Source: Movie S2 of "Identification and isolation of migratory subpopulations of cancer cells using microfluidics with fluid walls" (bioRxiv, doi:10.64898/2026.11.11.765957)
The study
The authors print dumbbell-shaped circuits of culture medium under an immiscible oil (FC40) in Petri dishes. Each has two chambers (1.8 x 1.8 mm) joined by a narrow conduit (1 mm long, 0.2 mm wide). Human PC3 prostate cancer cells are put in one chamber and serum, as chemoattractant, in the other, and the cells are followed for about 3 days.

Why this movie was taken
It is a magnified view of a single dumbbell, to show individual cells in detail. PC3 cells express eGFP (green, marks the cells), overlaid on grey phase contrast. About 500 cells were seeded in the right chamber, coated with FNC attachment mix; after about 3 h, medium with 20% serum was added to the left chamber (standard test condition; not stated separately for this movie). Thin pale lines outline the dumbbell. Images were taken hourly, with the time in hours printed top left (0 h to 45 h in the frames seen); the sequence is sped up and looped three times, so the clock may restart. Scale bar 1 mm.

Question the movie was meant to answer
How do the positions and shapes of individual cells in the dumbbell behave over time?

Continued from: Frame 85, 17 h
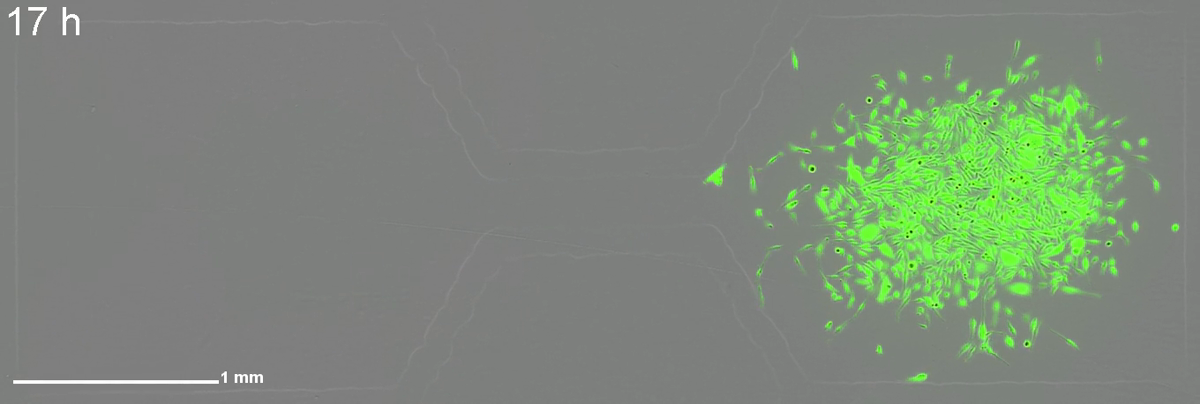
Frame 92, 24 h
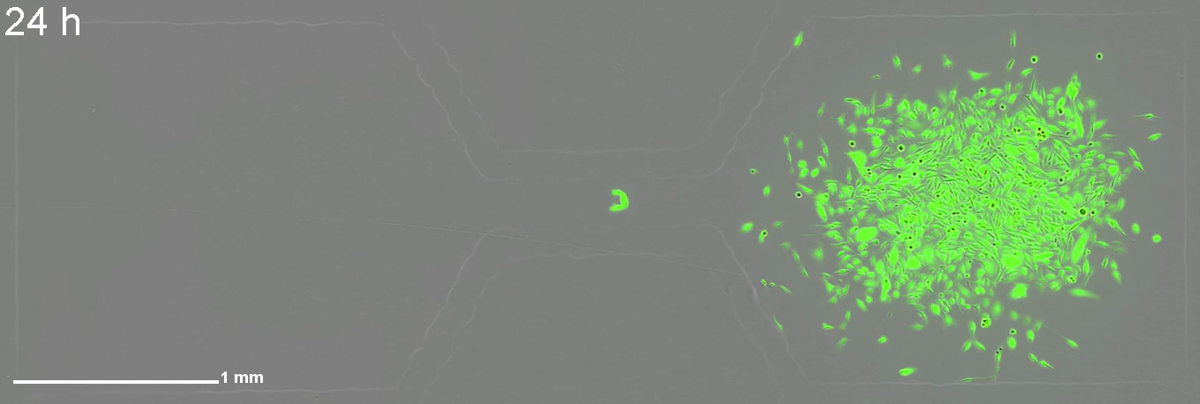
The very large PC3 cell crosses the near half of the conduit while another migrating cell, in the seeded chamber, turns back. The pioneer again covers about 0.48 mm toward serum at a mean of nearly 70 µm/h. Its serum-facing notch is already clear by 21 h, so the near-constant speed afterward suggests that the crescent is an efficient crawling shape, with protrusion and rear retraction well matched.

The cell at the lower fluid wall provides the contrast. It crawls about 0.2 mm along the wall, toward the conduit side, by 21-22 h, then reverses and regains over 0.1 mm by 24 h. A wall can guide a cell's axis without fixing its direction, so the pioneer's unbroken advance fits a serum cue somewhat better, although one persistent cell could do the same by chance. A small dim fringe cell also seems to near the mouth by 22 h, then retreats.

Two unusually large cells appear to enter mitosis. One below the patch pulls in its edges and is round at 22-23 h; a flat giant near the patch's upper edge rounds from 21 h. By 24 h each shows three or more dark bodies, suggesting multipolar division, although DNA is not labelled. Smaller round groups elsewhere come and go within an hour or two, as in ordinary mitosis.

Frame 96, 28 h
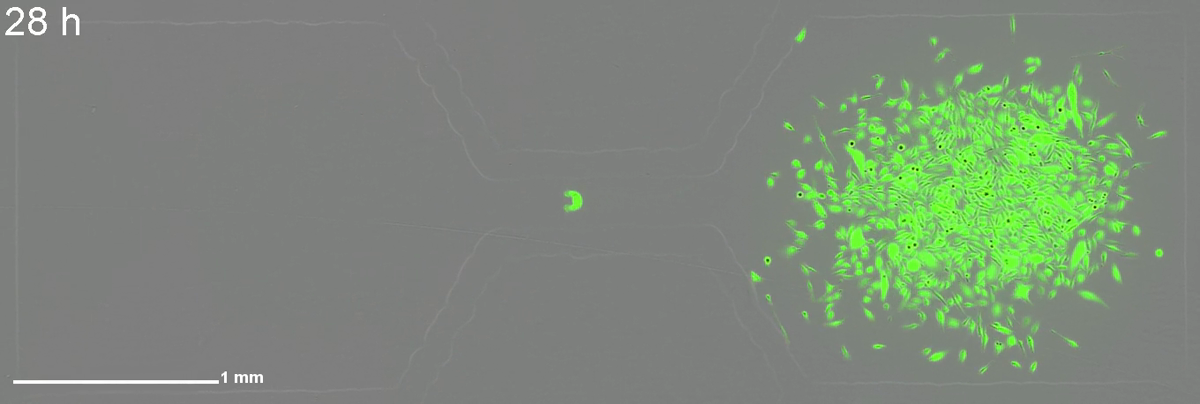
The very large PC3 cell keeps crawling toward serum but decelerates steadily: it covers about 0.22 mm in 4 h, going from about 65 to 45 µm/h. Its crescent survives, but the notch grows shallower from about 27 h while its footprint barely changes. The front-rear axis is intact, so slower protrusion or weaker traction is likelier than lost polarity.

The cell at the mouth's lower corner shows that fast motility is not tied to the serum direction. After arriving by 25 h, it runs about 0.2 mm along the fluid wall away from the conduit by 28 h, at roughly 70-80 µm/h, as fast as the pioneer at its best. The cell at the lower chamber wall also seems to continue away from the conduit.

The two large mitoses end differently. The one below the patch flattens at 25 h and yields at least two daughters of unequal size by 26 h. Near the upper edge, most of the dark bodies are gone by 25 h and one broad, flat area of cytoplasm occupies the spot, as if cytokinesis had failed. In other cancer lines, polyploid cells formed by failed cytokinesis are prone to multipolar division [PMC6721694], so such divisions could both use and renew the giants here. Isolated round cells nearby stay round throughout.

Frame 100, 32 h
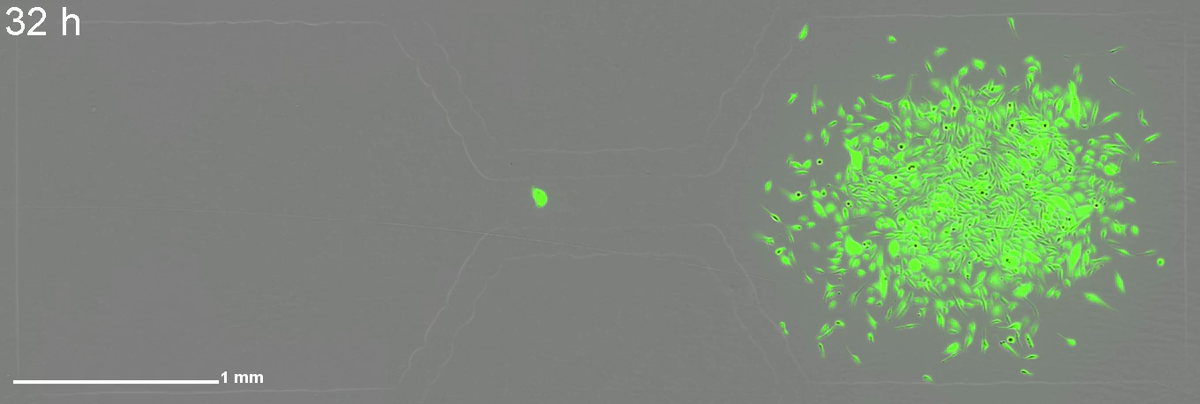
The very large PC3 cell slows and loses its crescent together. It advances about 0.16 mm toward serum, near 45-50 µm/h until 30 h and then 30-40 µm/h. The notch fills gradually over the same hours, is shallow at 31 h and gone by 32 h, when the cell is a compact, tapered oval with almost the same footprint. The arms are therefore probably drawn in, or the gap between them filled, while traction weakens; the movie does not show which comes first. The first pass showed it later crawling on as one cell, so this is a transient loss of shape rather than division.

The giants in the patch are not inert: they reshape their edges without travelling. One on the serum-facing side goes from blocky to triangular. At the tapered tip of another, the cell that had been round for about 8 h becomes a pair at 30 h and then two broad cells pressed against the giant at 31 h. They make its outline look wider, but stay distinct beside it at 32 h, so daughters of a slow mitosis are spreading there.

No other cell enters the conduit, so the advance remains solitary.

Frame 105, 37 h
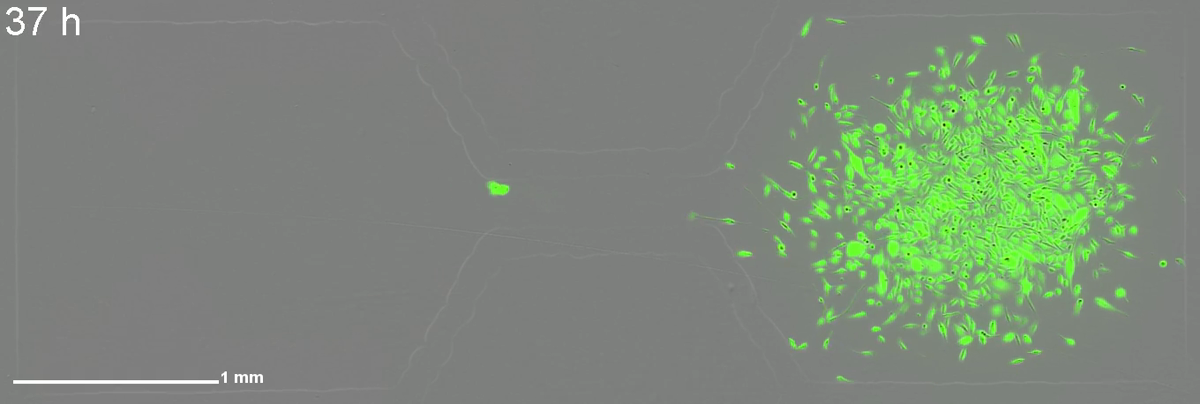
The very large PC3 cell repolarizes quickly and accelerates only gradually. Its compact oval is already a rod by 33 h, yet it moves toward serum at only about 30 µm/h, reaching roughly 45 µm/h by 36-37 h, when it becomes lumpy. Elongation therefore precedes full speed, as expected if the front-rear axis forms first and adhesion and traction recover more slowly.

The replay shows how the second entry begins. A single small cell at the near mouth carries a broad, faint fan toward serum until 34 h. The fan then speeds ahead, about 0.3 mm from 32 h, entering the conduit by 36 h, while the body gains only about 0.2 mm and the bridge between them thins to a thread. The leading edge keeps pulling faster than the body can follow, perhaps because the rear grips too firmly; a thin tail still runs back behind the body.

Near the mouth's corners, two more cells each shift nearly 0.1 mm toward serum in the last hour. This near-synchronous advance may reflect a shared cue, although outward crowding is equally possible.

The giant at the patch's serum-facing edge tapers into a diamond without travelling, and round cells beside another giant persist.

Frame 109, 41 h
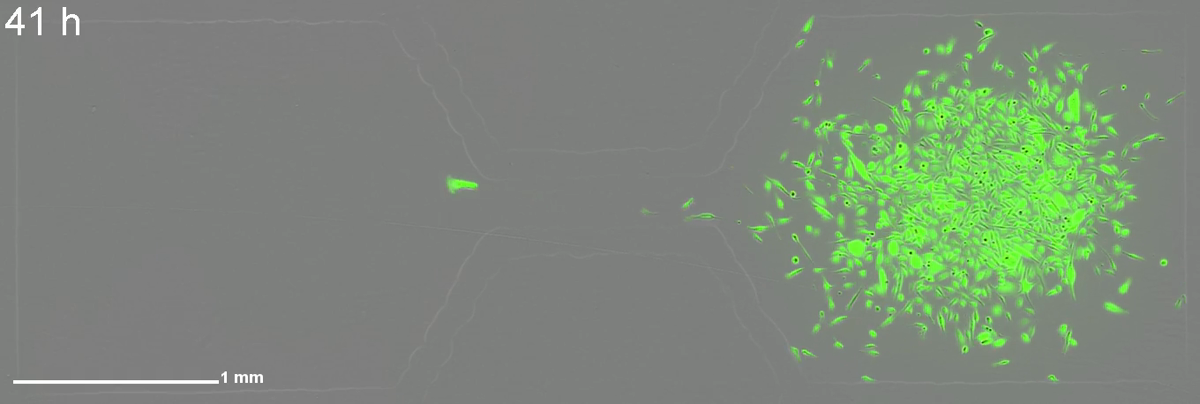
Two PC3 cells now follow the pioneer, but they do not move as a group, and the first is losing its front. Its dim tip sprints toward serum at roughly 90-120 µm/h until 39 h, then stops about 0.3 mm ahead of the body. The thread joining them has thinned beyond view by 39 h, and the body draws in its remaining process and crawls on, so the cell has probably torn and left its leading tip behind. In other cell types, cells without a nucleus can still polarize and migrate in two dimensions [PMC7500557], so a fragment could have kept moving for a time. The cell from the mouth's upper corner instead advances obliquely at 50-85 µm/h, faster than the far larger pioneer's 45 µm/h. The lower-corner cell turns back after 39 h, showing that any serum bias is weak.

The pioneer changes from lump to rod to wedge without changing speed as it leaves the conduit; shape and speed are less tightly coupled here than during its earlier slowing.

In the patch, the diamond-shaped giant stretches but stays put, and nearby spindle cells give a fresh round group by 41 h, possibly mitotic. Two other round cells drift about 60 µm apart without spreading, probably loosely attached and carried by neighbours.

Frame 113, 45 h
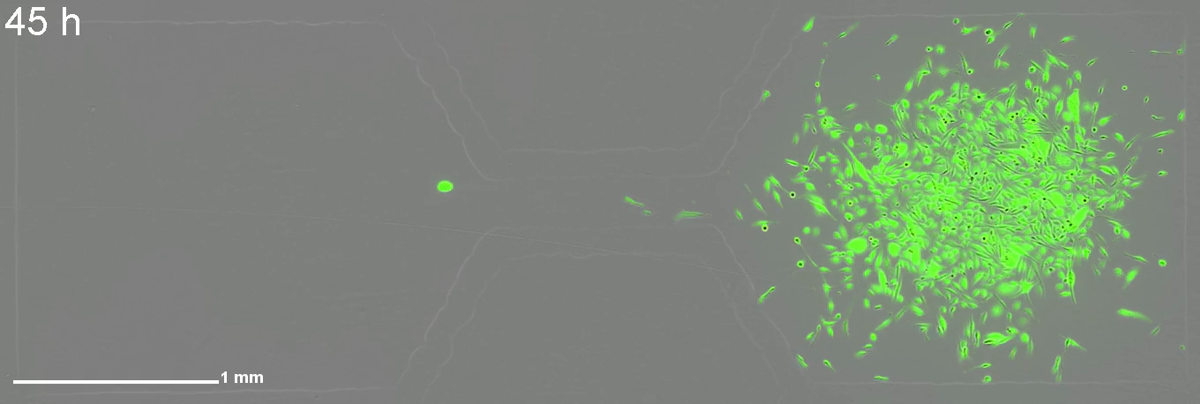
The very large PC3 cell loses its front before it stops. It slows from about 50 to 20 µm/h toward serum by 44 h as its wedge bends into a rod. At 45 h it is a compact oval lying nearer the rod's conduit-facing end. The serum-facing end has therefore retracted, probably because front adhesions released. Rear detachment alone would have drawn the body forward. It later respreads as one cell, so this is a reversible collapse of polarity.

In the conduit, the upper-corner cell advances roughly 0.2 mm in three hours, touches the stalled tip fragment at 43 h, lies alongside it at 44 h and has moved past it by 45 h. The fragment, smaller and dimmer, does not move, so the advancing front belongs to the upper-corner cell; the touch neither stops it nor restarts the fragment. The cell that shed the fragment gains only about 0.07 mm.

Another cell crawls along the slanted upper wall toward the mouth, as guidance or chemotaxis would predict. In the patch, a round group at the lower margin gives way to broad cells within an hour or two, perhaps after mitosis, while an upper cluster persists.

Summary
PC3 cells crawl by protruding, adhering and retracting their rears, and serum diffusing through the conduit should bias that cycle. At 0 h the attached cells form one dense patch. They spread in all directions and reach the other walls by the later hours, probably through random motility and crowding, with divisions from about 6 h. One very large cell leaves the patch by about 5 h and enters the conduit at about 17 h. It crosses as a crescent at about 65-70 µm/h, slows as the crescent fills in by 32 h, repolarizes, and exits by 41 h. It becomes compact by 45 h, respreads from about 50 h as one cell, advances slowly, and turns back by 66 h. Smaller cells enter from about 36 h; the first tears and leaves its leading tip behind, and only three cells, with that fragment, remain visible in the conduit at 66 h. A few giants in and below the patch round up and appear to divide abnormally. The core becomes looser and richer in round cells, probably a mixture of dividing, dying and poorly attached cells.

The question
The movie clearly shows that positions and shapes vary widely between cells and change over time. Most cells stay in the patch or disperse without obvious bias (0, 32 and 66 h). A few travel far toward serum, and only the very large cell reaches the other chamber. Its shape changes from crescent (24 h) to tapered oval (32 h), compact oval (45 h) and oblique spindle (66 h), while followers are thin and elongated. Shape and speed are only loosely linked. The movie only partly answers whether serum directs these behaviours: successive entries suggest chemotaxis, but reversals, wall-following and the lack of a serum-free control leave persistent random motility possible.

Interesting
1. The pioneer is exceptionally large, yet similarly large cells in the patch hardly travel. In a companion dumbbell from the same study a small cell crosses while a giant stays near the mouth, so size alone does not decide who migrates. The pioneer may be a polyploid cell in a motile state, or simply one that escaped crowding. At 21-26 h two other giants round up and show three or more dark bodies, suggesting multipolar division. Size and mobility are clear; ploidy is a guess. DNA staining and tracking of isolated large cells, with and without a serum gradient, would test this.

2. The pioneer's crescent collapses by 32 h and its front by 45 h, both reversibly, and it reverses near 66 h. A shallow gradient may fail to stabilise its front, but weaker adhesion is equally possible. The shape changes are clear; the cause is not. Imaging actin and adhesions alongside a gradient tracer, with uniform-serum controls, would separate these.

3. Migrating cells shed pieces of their fronts. The first small follower's tip runs about 0.3 mm ahead, parts from the body by about 39 h, and remains as a small round body; the pioneer loses an arm tip between 59 and 62 h; and a giant in the companion dumbbell leaves a piece in its conduit in the same way. The follower later extends a second process, to about 0.45 mm overall, while its body stalls. Protrusion probably outruns release of the rear. The separations are visible at hourly intervals; the lack of a nucleus and the cause are guesses. Nuclear and membrane labels with minute-scale imaging, on weaker and stronger coatings and with myosin inhibition, would help.

